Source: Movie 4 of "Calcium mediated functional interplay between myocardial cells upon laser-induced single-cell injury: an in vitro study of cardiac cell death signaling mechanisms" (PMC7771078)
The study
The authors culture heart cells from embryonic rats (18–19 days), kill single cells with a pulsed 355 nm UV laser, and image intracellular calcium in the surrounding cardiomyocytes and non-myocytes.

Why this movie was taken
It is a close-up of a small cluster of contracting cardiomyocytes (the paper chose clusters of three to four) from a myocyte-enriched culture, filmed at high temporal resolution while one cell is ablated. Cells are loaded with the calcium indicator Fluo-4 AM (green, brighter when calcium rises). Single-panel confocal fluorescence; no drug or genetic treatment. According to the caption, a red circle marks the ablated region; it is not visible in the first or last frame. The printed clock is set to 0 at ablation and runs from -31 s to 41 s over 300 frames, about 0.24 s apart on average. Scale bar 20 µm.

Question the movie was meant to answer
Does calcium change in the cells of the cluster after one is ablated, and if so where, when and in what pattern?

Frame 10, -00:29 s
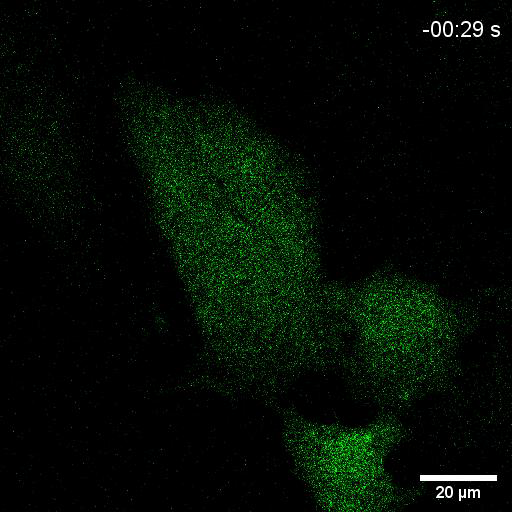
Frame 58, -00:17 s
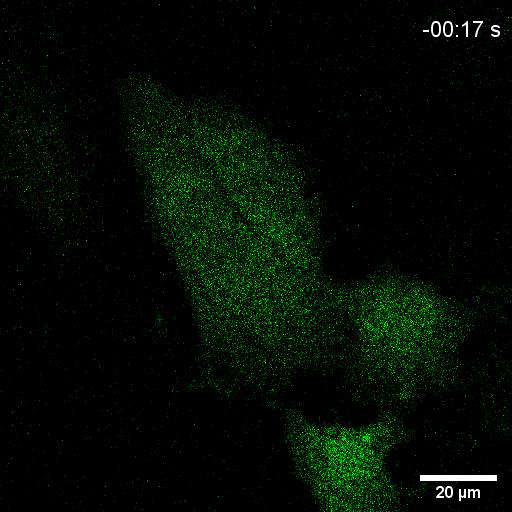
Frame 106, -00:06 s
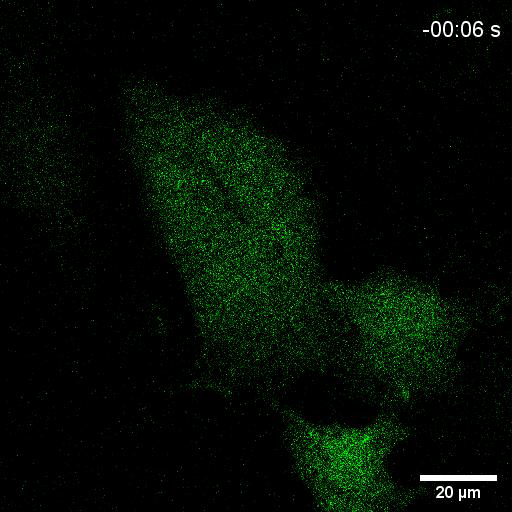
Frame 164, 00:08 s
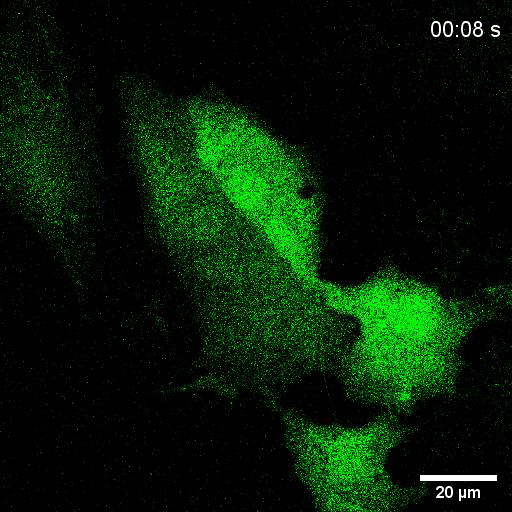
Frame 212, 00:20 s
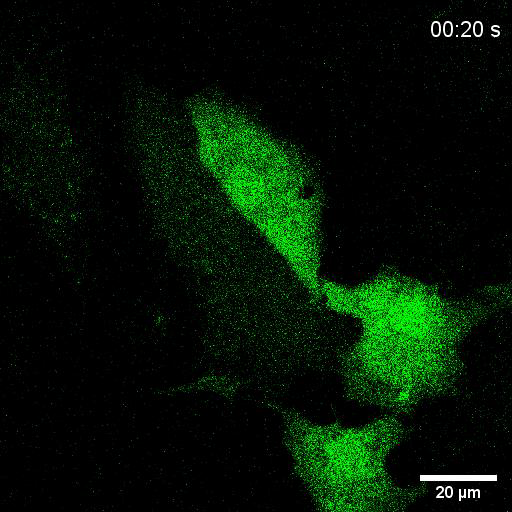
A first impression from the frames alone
The partner's large calcium rise enters at the neck end, not along the long border it shares with the dying cell. The partner shares a border of several tens of micrometres with the ablated cell. By my rough geometry, the middle of that border is closer to the laser spot than the neck. Measured timing nevertheless puts the start of the partner's fourfold rise at its neck end, moving upward, and the rounder cell's second rise also starts at the neck. A diffuse extracellular signal or uniformly permeable lateral contact should have entered first at the nearest border. I infer one local portal, possibly an end-to-end gap junction plaque like a young intercalated disc, feeding both neighbours. Gap junctions concentrated at cell ends are known from mature myocardium; in embryonic cells they are usually more scattered. The neck end could instead be more sensitive to calcium or simply thinner.

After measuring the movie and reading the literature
Calcium enters neighbour's lower end, late beside slit
In one filmed cluster, after one heart cell was killed by laser, calcium rose first in the lower part of its long neighbour, a stretch that includes both the border point nearest the laser and the 'neck' end, and latest beside a dark slit between the two cells.

The tests that would settle the mechanism, a junction stain of this cluster, a blocker, and ablation at other distances, cannot be run here, and no other movie opened resolves the borders at this speed. Everything below rests on one partner cell in one movie.

When the laser hits, calcium spreads through the struck cell as a ring. Within a second the long neighbour brightens about fourfold. The first reader saw this begin at the neighbour's lower, neck end and inferred a single junctional portal.

The direction is real. The lower part of the neighbour leads the middle by about 0.2-0.3 s at every threshold, baseline and depth I tried, after correcting for line scanning, and subtracting spill from the dying cell leaves the order unchanged.

The exact entry point is not settled. The border point nearest the laser (17.6 µm away, against 26.0 µm for the neck tip) lies within the early stretch. At onset the two tie, or the nearest point is slightly first. At 60% of peak the neck is ahead by 0.23-0.34 frame, at two of three depths, and the delay from one cell to the other is shortest at the neck. So a unique neck portal is not shown, but a stronger contact near the neck remains possible. The rounder cell leads near the neck and also along its facing edge.

A visible structure offers an explanation. Before ablation a dark slit runs along the upper border and fades lower down. Beside it the neighbour lags by about 0.5 s, although the dying cell is already bright there; the lag falls to 0.2-0.4 s over the lowest 20 µm. Lag follows slit depth, p = 0.036 in a shift test, but several bins do not fit and position along the border predicts lag nearly as well. That the slit is a true gap, and that gap junctions carry the signal below it, are inferences.

Two rivals stay open. The neighbour's eight later spontaneous waves also run from low to high, with about a third of the delay, so local excitability may contribute. A cell across a dark strip also responds within about a second, so an extracellular messenger is possible.

The paper already says that spread starts from distant points at cell borders and boxes the neck in Fig. 7a; its Cx43 staining shows many border puncta. What is added is the timing along one border. This is a modest case of uneven coupling between two cells, not evidence for a young intercalated disc.

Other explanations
1. Single end-to-end plaque at the neck (original reading), 0.2. For: lag is shortest at the neck (0.21 s); at 60% the tip leads the nearest point by 0.23-0.34 frame; the rounder cell leads near the neck. Against: at onset the neck ties with, or follows, the nearest point; the rounder cell also leads along its facing edge.

2. Lower part intrinsically more excitable or thinner, 0.25. For: later spontaneous waves (8 upstrokes, frames 222-294) also run lower and right side to top; latency 4.83 at s 40, 5.21 at s 10. Against: that gradient is about 0.4 frame, against 1.2-1.4 after ablation, and the top is last in them (6.09) but not after ablation.

3. Nearest-point entry through uniform contact or an extracellular signal, 0.2. For: onset is as early at the nearest point as anywhere, or earlier; cell 5, across a dark strip, rises from its near side at frames 134-136. Against: s 6-22 lags 0.5 s behind an ablated side that is already bright.

4. Optical overlap or scan order as the sole cause, 0.05: tested, does not remove the lower-to-middle order. It could still affect the small neck-versus-nearest difference.

The small first rise at frames 129-130 is a separate near-synchronous event. It shifts onset estimates, so both baselines are reported. The probabilities are for the main cause; rivals may act together.

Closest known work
Nearest: PMC7771078 (source, opened): same movie, border-point entry stated, neck boxed. What is left as new: the timing along the border (late beside the slit, early over a broad lower stretch) in 1 partner cell.

PMC9842683 (opened): injured rat myocytes in whole heart have waves at 117.8 µm/s that did NOT extend to neighbours; same speed range, opposite intercellular result.

PMC4195880 (opened in part): Cx43 with IP3 receptors at interfaces of neonatal rat myocytes; bleaching tests of coupling; no wave-entry map in the passages read.

PMC5640625 (opened in part): astrocyte waves use gap junctions near and ATP further out; other cell type, no sub-border timing in the passages read.

PMC7758443 (opened in part): model of coupled myocytes.

PMC6082312 and PMC4201087: openings seen only, reviews of the intercalated disc.

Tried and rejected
Rejected as sole cause: scan order and light spill; the lower-to-middle order survives both.
Not settled: neck tip versus nearest border point, which changes with threshold, baseline and depth. My earlier statement that they are simply tied is withdrawn.
Weakened: second entry at the upper end, clear at 60% but within error at onset.
Weakened: slit-depth correlation, p = 0.0004 treating bins as independent, 0.036 in a shift test.
Not excluded: intrinsic excitability; later waves share the direction.
Repeat in Movies 1 and 5: sampling inadequate.
Ten literature searches found no map of where a calcium wave enters a neighbouring heart cell.

